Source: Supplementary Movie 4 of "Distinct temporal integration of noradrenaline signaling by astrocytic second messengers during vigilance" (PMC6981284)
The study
The authors use two-photon imaging in living mice to follow noradrenergic axons, which come from the locus coeruleus (LC), together with calcium and cAMP in cortical astrocytes, and ask how axon activity relates to astrocyte signalling.

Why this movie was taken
It is one of a pair of recordings of spontaneous activity, with no stimulus, in awake head-fixed NAT-cre mice (auditory cortex, per the methods). LC axons express the calcium sensor GCaMP6.f and astrocytes express the red calcium sensor R-CaMP1.07 (GFAP promoter); both brighten when calcium rises. Two panels show the same field at the same time: left, yellowish on black, apparently the axons; right, red, apparently the astrocytes (assignment inferred from colour; no labels). The axon images may be background-processed, as in the paper's analysis. Each panel is probably 400 × 400 µm. There are 100 frames; the methods give 5 Hz for axon imaging, but this movie's frame interval and playback speed are not stated.

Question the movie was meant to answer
Does calcium change in the axons and in the astrocytes during this recording, and if so, when, where, and is there any relation between the two?

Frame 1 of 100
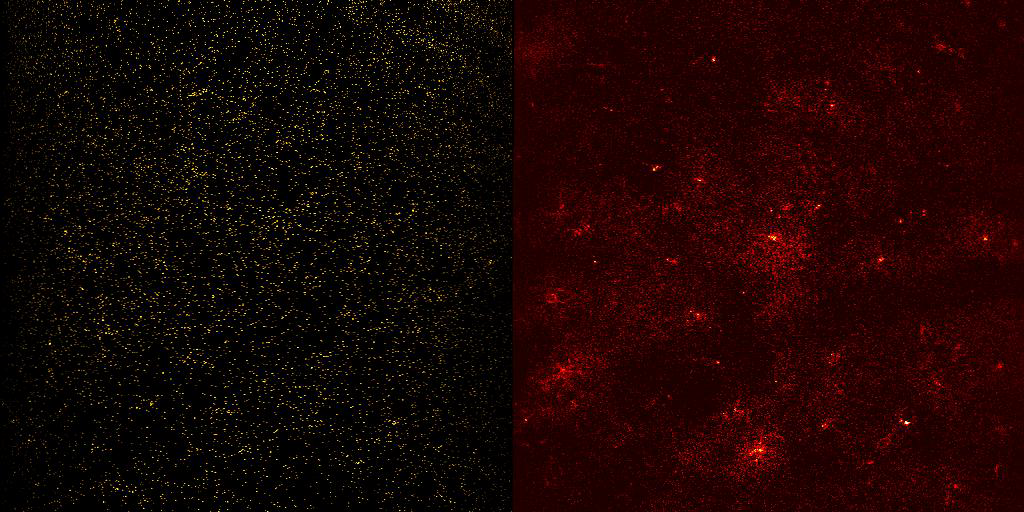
Locus coeruleus neurons in the brainstem send thin, branching noradrenergic axons throughout the cortex, where they release noradrenaline from varicosities, largely into the extracellular space. Spikes open voltage-gated calcium channels in these axons, so GCaMP6.f should brighten when they fire. Nearby astrocytes carry noradrenaline receptors: in other work, α1 receptors act through Gq and IP3 to release calcium from the endoplasmic reticulum, typically over seconds, while β receptors raise cAMP, which R-CaMP1.07 cannot report. With no stimulus given, the recording asks whether spontaneous axon activity, which tends to follow arousal, is accompanied by astrocyte calcium rises, and in what order.

At the start the astrocytes appear mostly quiet. R-CaMP1.07 is dim across most of the field, with a few bushy patches, some around a bright centre, that probably are the somata and fine processes of single astrocytes, plus scattered bright points that may be processes or endfeet. One frame cannot tell whether these patches have raised calcium or simply express more sensor. The axons show only scattered GCaMP6.f speckle with no continuous fibre standing out, which fits low activity, though noise and background processing could hide thin axons. This frame is therefore a provisional baseline for both cell types.

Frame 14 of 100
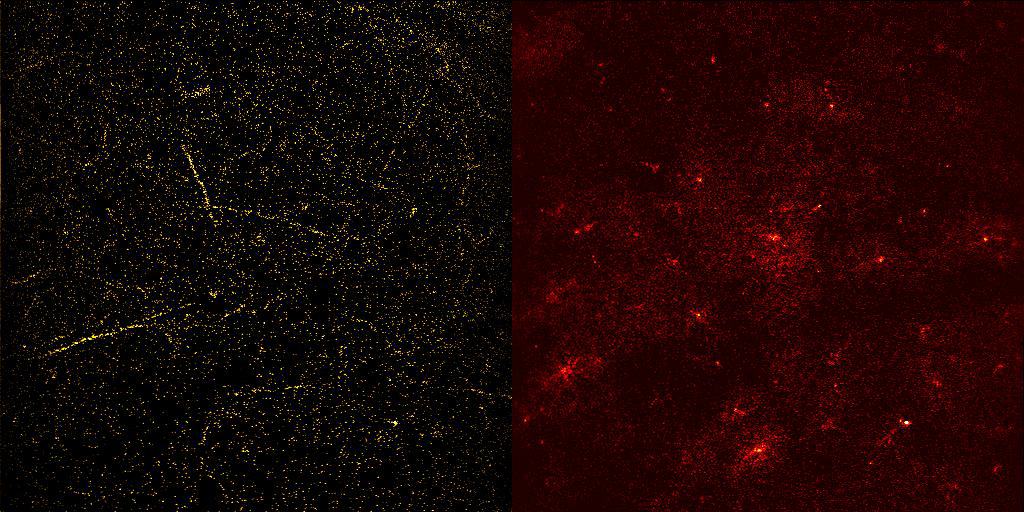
The LC axons are firing a spontaneous burst, while the astrocytes have not yet responded. GCaMP6.f showed at most faint traces of fibres through frame 10; at frame 11 many thin axons brighten together across the field and at frame 12 they peak. By frame 14 calcium has slipped to roughly 60–75% of that peak, with many branches still standing out, so the bout is fading but not over. A rise this fast and widespread fits spikes invading many branches almost at once and opening their calcium channels. The branches could belong to one widely branching LC neuron or to several firing together, perhaps during a moment of arousal.

R-CaMP1.07 shows no matching rise: the same astrocyte patches persist at similar or slightly lower brightness. A few points fade or sharpen as the field begins to shift slightly at frames 13–14, but the axon signal began before that shift, so movement did not produce it. If noradrenaline was released, Gq–IP3 signalling may simply need longer, or this burst may be too weak alone.

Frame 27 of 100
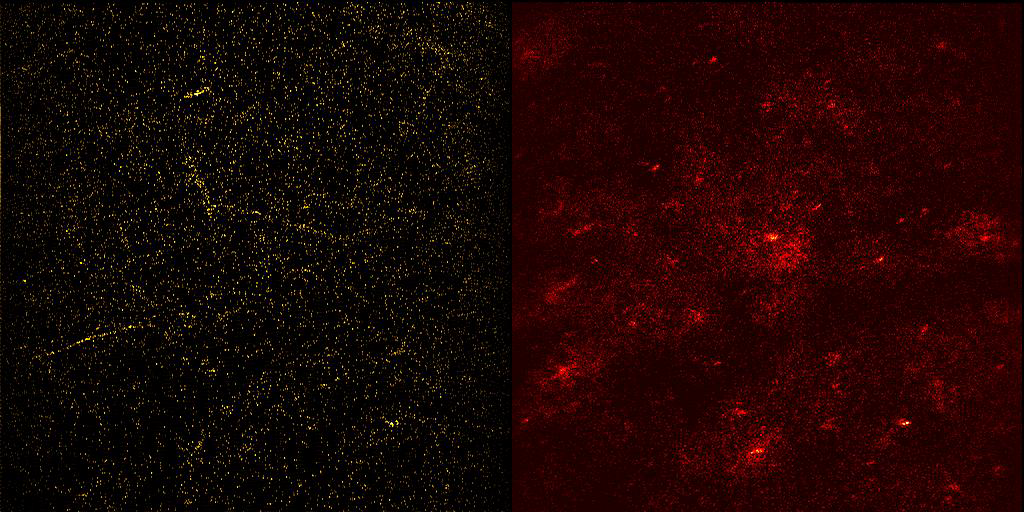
The LC axons have fired a second, smaller bout before the first was fully cleared, and calcium has begun to rise slowly in a few astrocytes. After frame 14 many branches stay lit to about frame 17, then fade by frames 19–21 without returning to the starting level. At frames 22–24 GCaMP6.f rises again in the persistent segments, the branch joining them and fibres in distant parts of the field, then weakens by frame 27. Shared brightening in separate branches fits renewed spiking better than flicker in a few fibres.

Near the edge of the field, R-CaMP1.07 gradually fills a bushy territory around what was mostly a bright point, from about frames 16–20, and is about 30% above its starting level by frame 27. The central astrocyte and the fine processes beside it start climbing at about frames 20–24, to about 16%. Slow build-up through fine processes fits store release better than noise. The field is shifting slightly, which probably means the mouse is moving, so axons and astrocytes could both be following arousal; the order alone cannot show that noradrenaline caused the rise. There is still no field-wide astrocyte response.

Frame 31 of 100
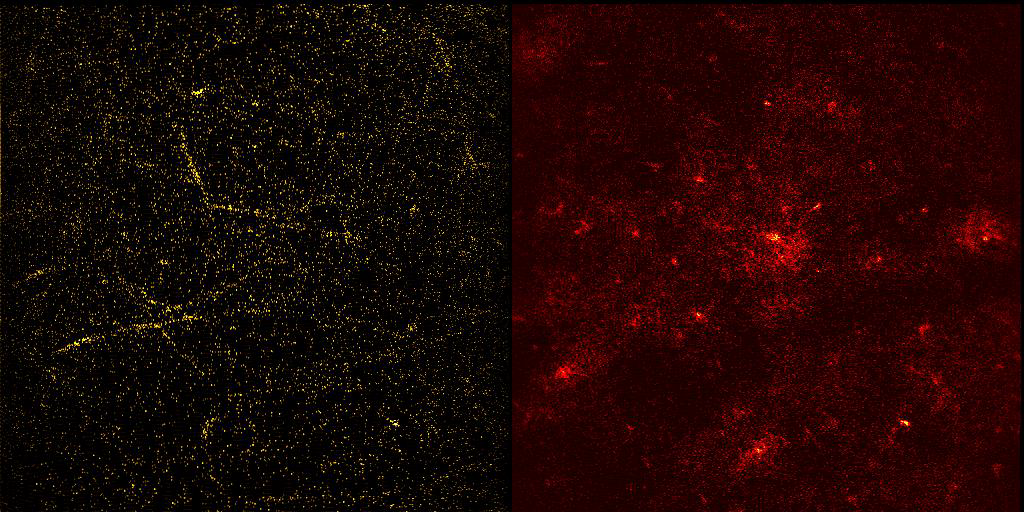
The LC axons are entering a third bout while calcium is already rising in several astrocytes. GCaMP6.f declines through frame 29 to its lowest since the first bout and is weak at frame 30. At frame 31 the persistent fibres strengthen and lengthen, while thin branches crossing one of them and segments in distant parts of the field appear with them. This abrupt, shared onset fits a new volley of spikes entering many branches and reopening calcium channels. With only one frame at this level, its size and duration are unknown.

R-CaMP1.07 roughly doubles its gain in the first responder near the field edge, from about 30% to 60% above the starting level, and the central astrocyte reaches nearly 30%. The patch below it and the diffuse band rise less, by about 15%. All this began before the third volley, so it can only reflect the earlier bouts or another shared drive; any contribution from the new one should come later. The field is shifted most around frames 30–32, so movement distorts some fibres and astrocyte points, but it does not explain the smooth multi-frame rise.

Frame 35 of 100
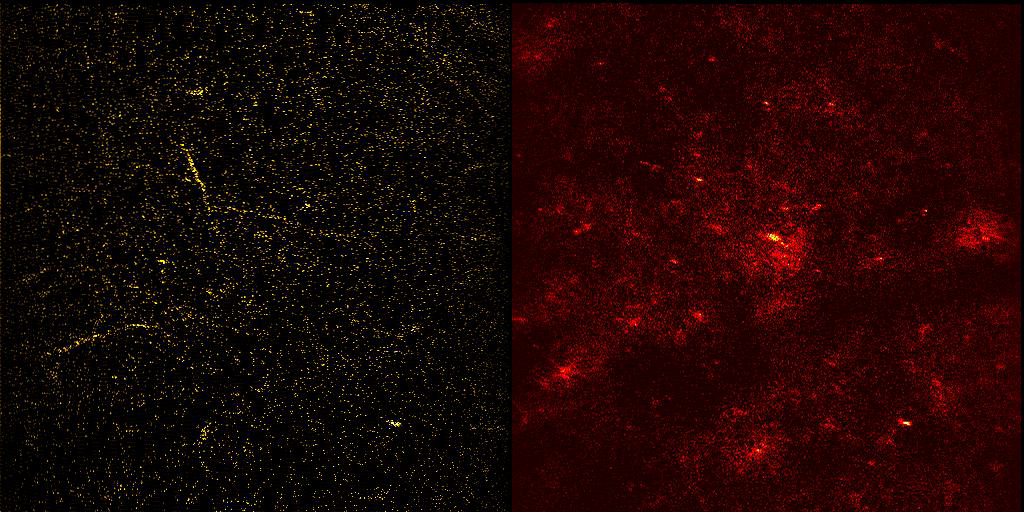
The LC axons have completed a third bout and are quietening, while astrocyte calcium continues the rise that was already under way. GCaMP6.f stays high in many branches through frames 32–33, with crossing fibres and distant segments lit together, so the volley lasted about three frames and nearly matched the first bout in strength. By frame 34 most thin branches have dimmed, and by frame 35 mainly the same few persistent segments remain. Different branches fading together fits a shared drop in firing followed by calcium clearance.

R-CaMP1.07 climbs without a step at the volley: by frame 35 the central astrocyte is almost 40% above its starting level, the fine processes beside it more, and the diffuse band and the astrocyte across the dark band about 30%. The first responder is already near 75% and flattening. Slow, cumulative gain after closely spaced axon bouts is what accumulating noradrenaline and Gq–IP3 store release could produce. Because the rise preceded this bout, the third volley may have added to it but did not start it. The field is still shifted, so arousal with movement remains another explanation for both.

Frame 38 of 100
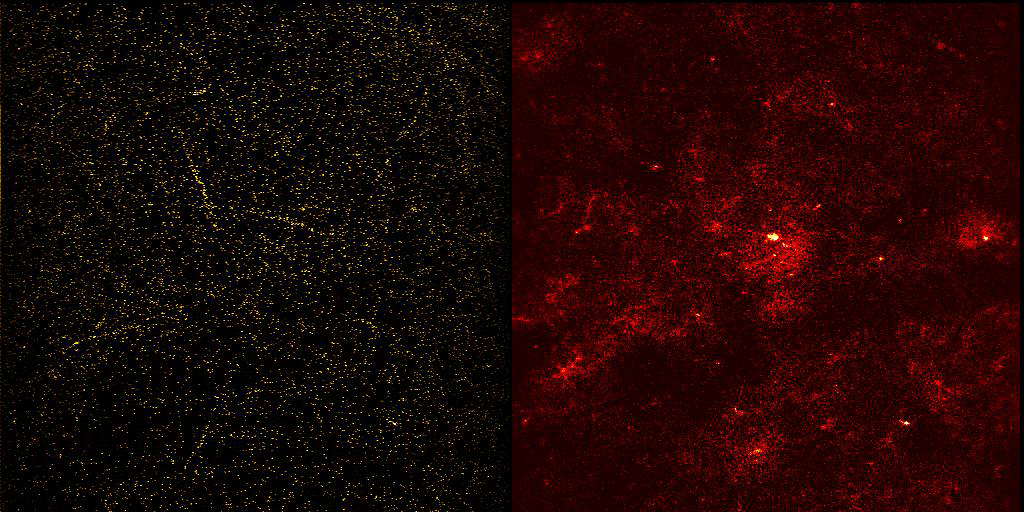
Calcium is building faster in several astrocytes while the LC axons finish their third bout. From frame 36 to 38, R-CaMP1.07 brightens step by step around the central astrocyte, now about 50% above its starting level with an intensified central spot, and in the processes beside it. The diffuse band, the small patch below the central cell and the astrocyte across the dark band each reach about 40%. Spread through fine processes of more than one cell over successive frames fits slow store release better than single-frame noise. It is not uniform: the astrocyte that rose first gains little more, and patches at the far end of the band have only begun.

The axons are not silent at once. At frames 36–37 the persistent segments and some distant branches brighten again, clearly below the bout, and weaken by frame 38, which suggests a small after-volley. Astrocyte calcium thus climbs through and beyond three axon bouts, the order expected if noradrenaline acts through Gq and IP3, though shared arousal or local neuronal activity could also drive it.

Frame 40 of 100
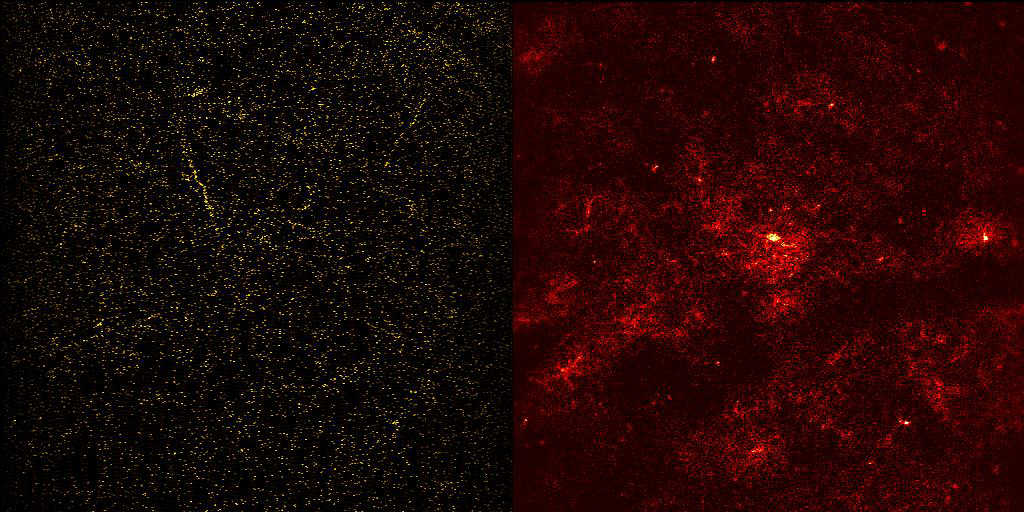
Astrocyte calcium is rising quickly and reaching more territories while the LC axons stay near baseline. From frame 38 to 40 the central astrocyte goes from about 50% to nearly 60% above its starting level, and the diffuse band, the small patch below the central cell and the astrocyte across the dark band from about 40% to the mid-50s. The share of the field with a clear rise grows from about a quarter to nearly 40%. The first responder stays high without gaining much. Territories joining at different times fit each cell releasing stored calcium on its own schedule after a shared signal. Those farthest from the first responder tend to lag, however, so some slow spread between astrocytes is not excluded.

In the axons, one persistent GCaMP6.f segment dims at frame 39 and returns at frame 40, while a neighbouring one fades. This is flicker rather than a new volley, so the astrocyte rise is outlasting the third bout. The gain is too broad and regular to come from the small field shifts still present.

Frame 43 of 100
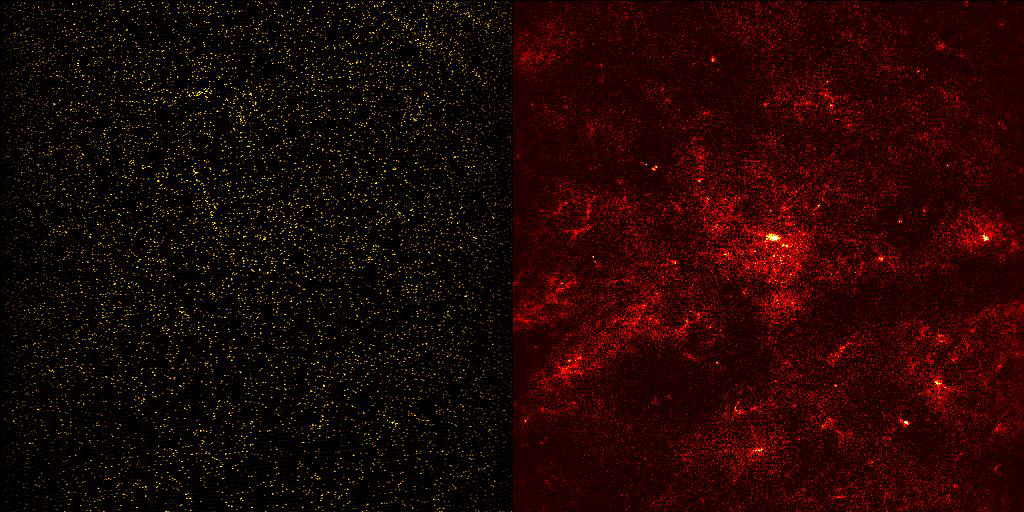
Astrocyte calcium is still climbing and now involves most of the visible territories, while the LC axons have fallen to about their starting level. Across the dark band from the central cell, one astrocyte develops a bright R-CaMP1.07 centre, about double its starting brightness by frame 43, within its brightening bushy territory. This probably means calcium has risen in its soma or a major process as well as in fine branches. The diffuse band reaching toward the central astrocyte gains too, to almost 80%. The central cell and the first responder gain only slowly now, while patches at the band's far end are still early in their rise.

The last persistent axon segment flickers and is only faintly beaded by frame 43, with no new volley. Astrocyte calcium therefore keeps building without matching axon calcium, which fits slow, self-sustaining IP3-driven store release after a series of triggers. The triggers could be noradrenaline from three closely spaced bouts, but timing alone cannot show this.

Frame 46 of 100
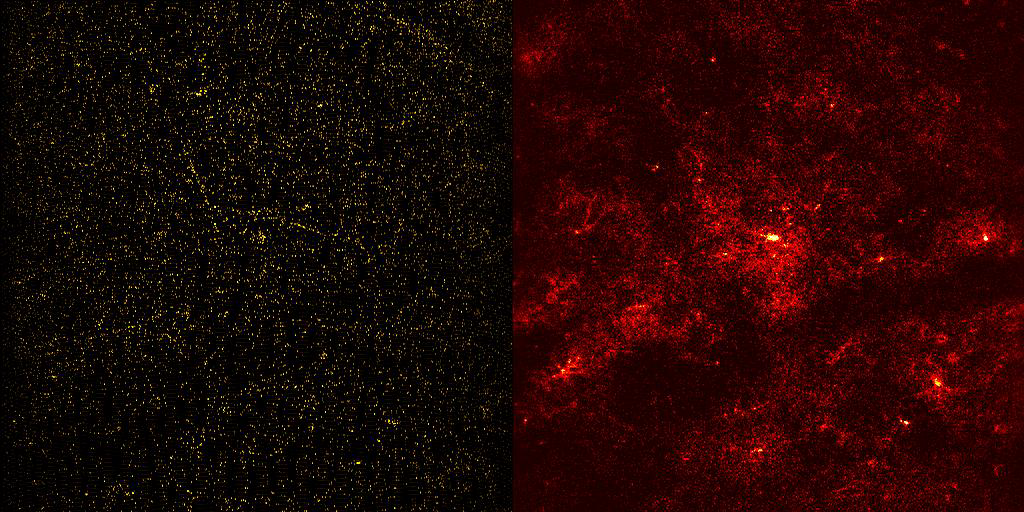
Astrocyte calcium is still rising, but the cells that rose first are levelling off, while the LC axons show a faint return of activity. R-CaMP1.07 continues upward from frame 44 to 46 in the diffuse band, in the processes beside the central astrocyte and in the astrocyte across the dark band, whose centre is now more than double its starting brightness. Patches at the far end of the band reach about 40% and are far from finished. The central astrocyte and the first responder are near a maximum, where IP3-driven release is probably balanced by pumping back into stores. The cells are therefore at different points of the same slow transient.

In the axons, GCaMP6.f is at its starting level at frame 44, and a few branches around the persistent fibre appear faintly at frames 45–46. This could be sparse new firing, far weaker than any of the three bouts, and it comes too late to have started the astrocyte rise. The field settles back to its original position by frame 46, so any movement has probably ended.

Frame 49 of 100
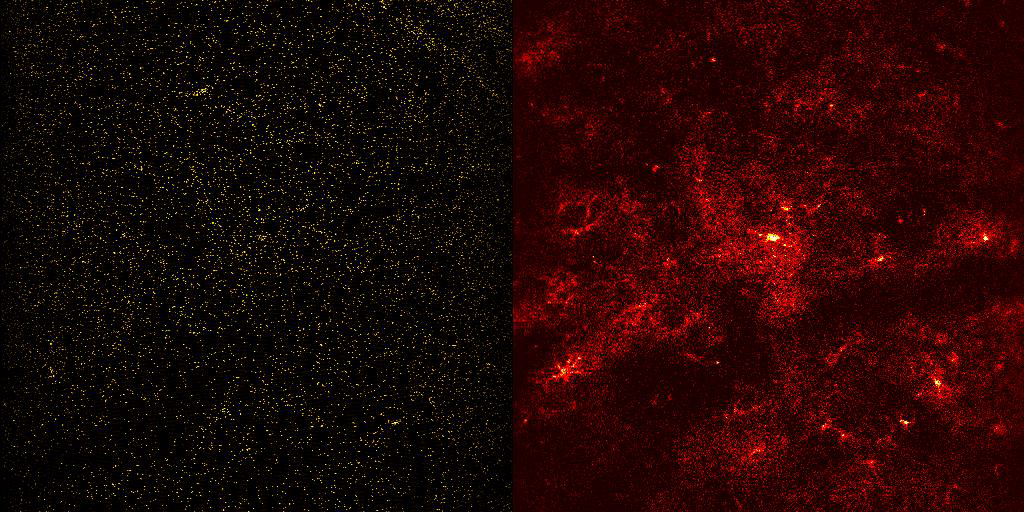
Astrocyte calcium is level in the early responders but still rising in the late ones, and the LC axons drop back to near silence. The branch that showed GCaMP6.f at frame 46 has broken up by frame 47 and is essentially gone by frame 49, leaving one short persistent segment and a bright point. The faint return of activity was therefore at most brief, sparse firing and not the start of another bout.

R-CaMP1.07 holds in the central astrocyte, the diffuse band and the first responder. The patches at the far end of the band climb from about 40% to more than 50% above their starting level, and fine processes near the lower-edge astrocyte also gain. These were already rising before the weak axon activity, so it need not explain them. With the field now still, several processes sharpen because they hold more calcium rather than because the plane has moved. Calcium rising without visible axon firing probably reflects continuing store release that outpaces pump uptake in the late cells and only balances it in the early ones.

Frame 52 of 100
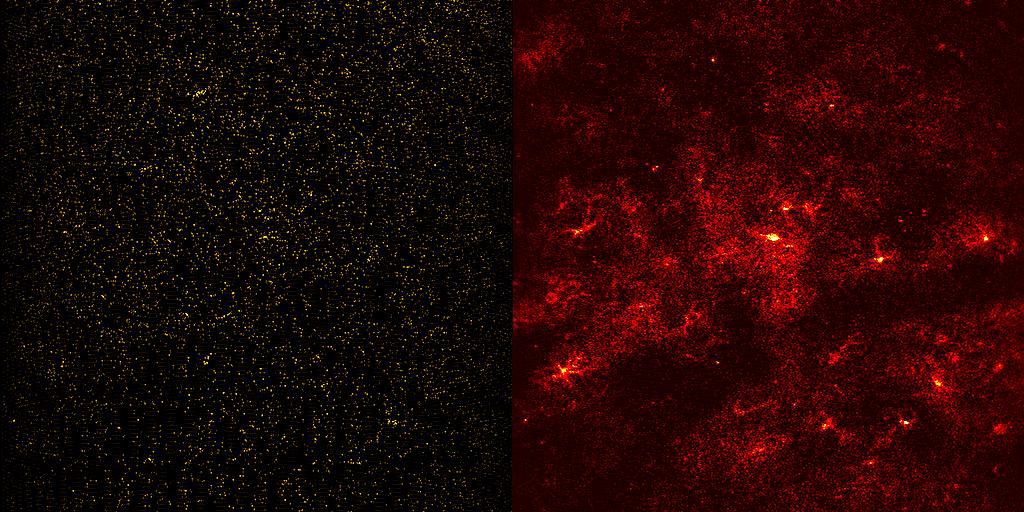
The astrocyte population is approaching its calcium peak, with late territories still gaining as the early ones level off, and the LC axons remain near silence. R-CaMP1.07 stays high in the central astrocyte, the diffuse band beside it, the first responder and the cell across the dark band. The branched processes at the far end of the band rise from about 40% to more than 50% above their starting level between frames 49 and 52, and fine processes beside the lower-edge astrocyte from about 35% to 50%. The gain is spread over whole territories in a still field, so it is a calcium rise and not a focus change.

In the axons, the short persistent GCaMP6.f segment strengthens a little at frame 51 and fades again at frame 52, with no recruitment of other branches. The late astrocytes thus keep rising well after the third bout. They may have slower Gq–IP3 signalling, receive less noradrenaline, or be recruited by their neighbours; the recording cannot separate these.

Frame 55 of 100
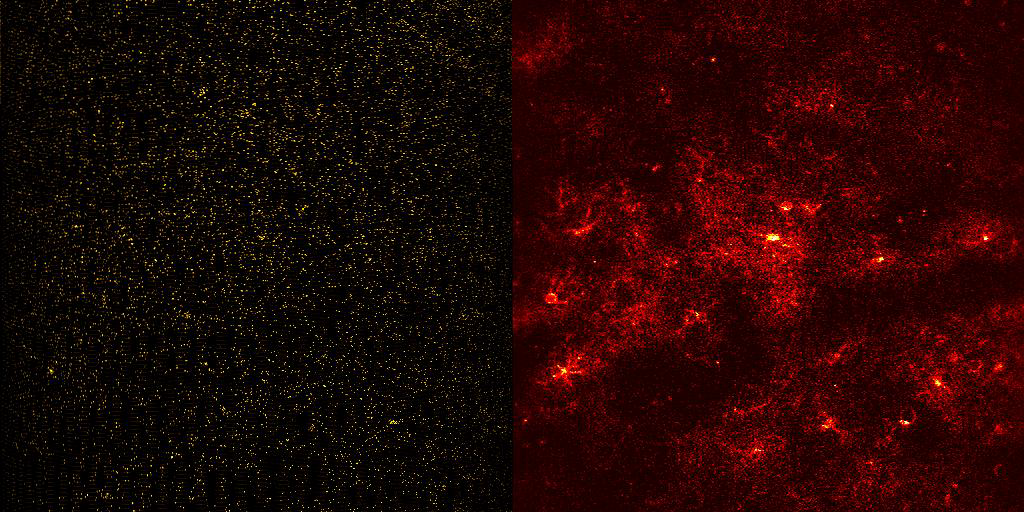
Astrocyte calcium reaches its field-wide peak at about frame 54 and turns, while the LC axons stay near silence. The cells are out of step. The first responder is already declining, from near 80% to about 70% above its starting level, and the central astrocyte, the processes beside it and the diffuse band begin to slip by frame 55. The astrocyte that rose earliest is thus also clearing calcium early, as pumps return it to stores faster than release supplies it.

Late territories still rise: the branched processes at the band's far end, the fine processes near the lower-edge astrocyte, and a patch near the opposite edge where a small ring-shaped structure stands out at frames 54–55, perhaps a soma outline or an endfoot around a capillary. Its brightening accompanies a gain in the surrounding patch, so local calcium is the likelier reason.

The axons show only flickering GCaMP6.f remnants. The astrocyte peak comes about twenty frames after the third bout and does not need ongoing detectable axon firing, although noradrenaline itself is not measured here.

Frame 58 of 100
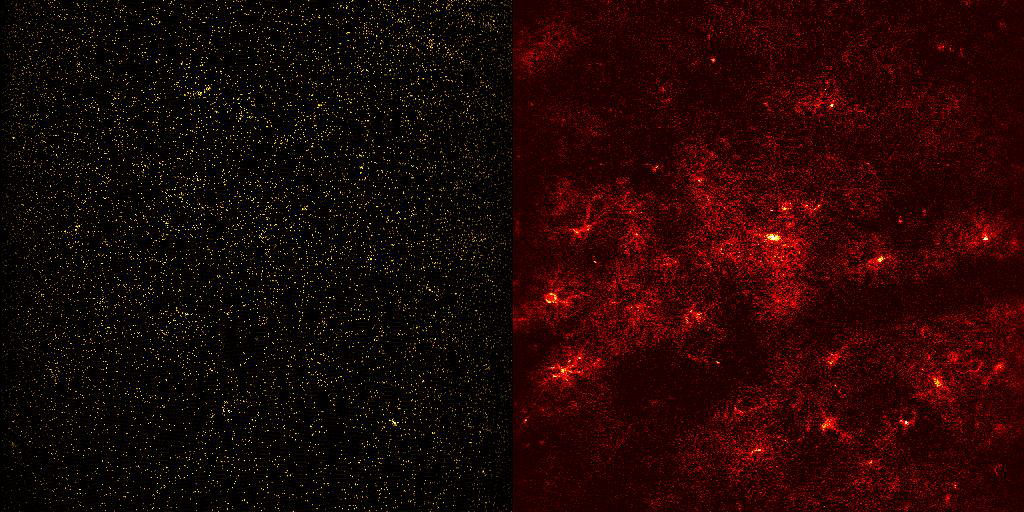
Astrocyte calcium is now falling in the early responders while the late ones hold, and the LC axons remain near silence. Between frames 55 and 58, R-CaMP1.07 drops steadily in the first responder, the central astrocyte and its fine processes, the diffuse band and the territory across the dark band, each losing roughly a tenth of its gain or more. The early clearance seen at frame 55 is therefore real: pump uptake has begun to exceed store release in these cells.

The branched processes at the band's far end and the patch around the small ring-shaped structure stay at or near their maximum, so those cells are still balanced. The ring is present in every frame, which makes it a stable soma outline or endfoot rather than noise.

In the axons, a short GCaMP6.f segment flickers at frames 56–57 without recruiting other branches. Astrocytes thus leave their peak without any visible change in axon activity, as expected if the transient ends by each cell's own calcium removal or by fading noradrenaline; this recording cannot tell which.

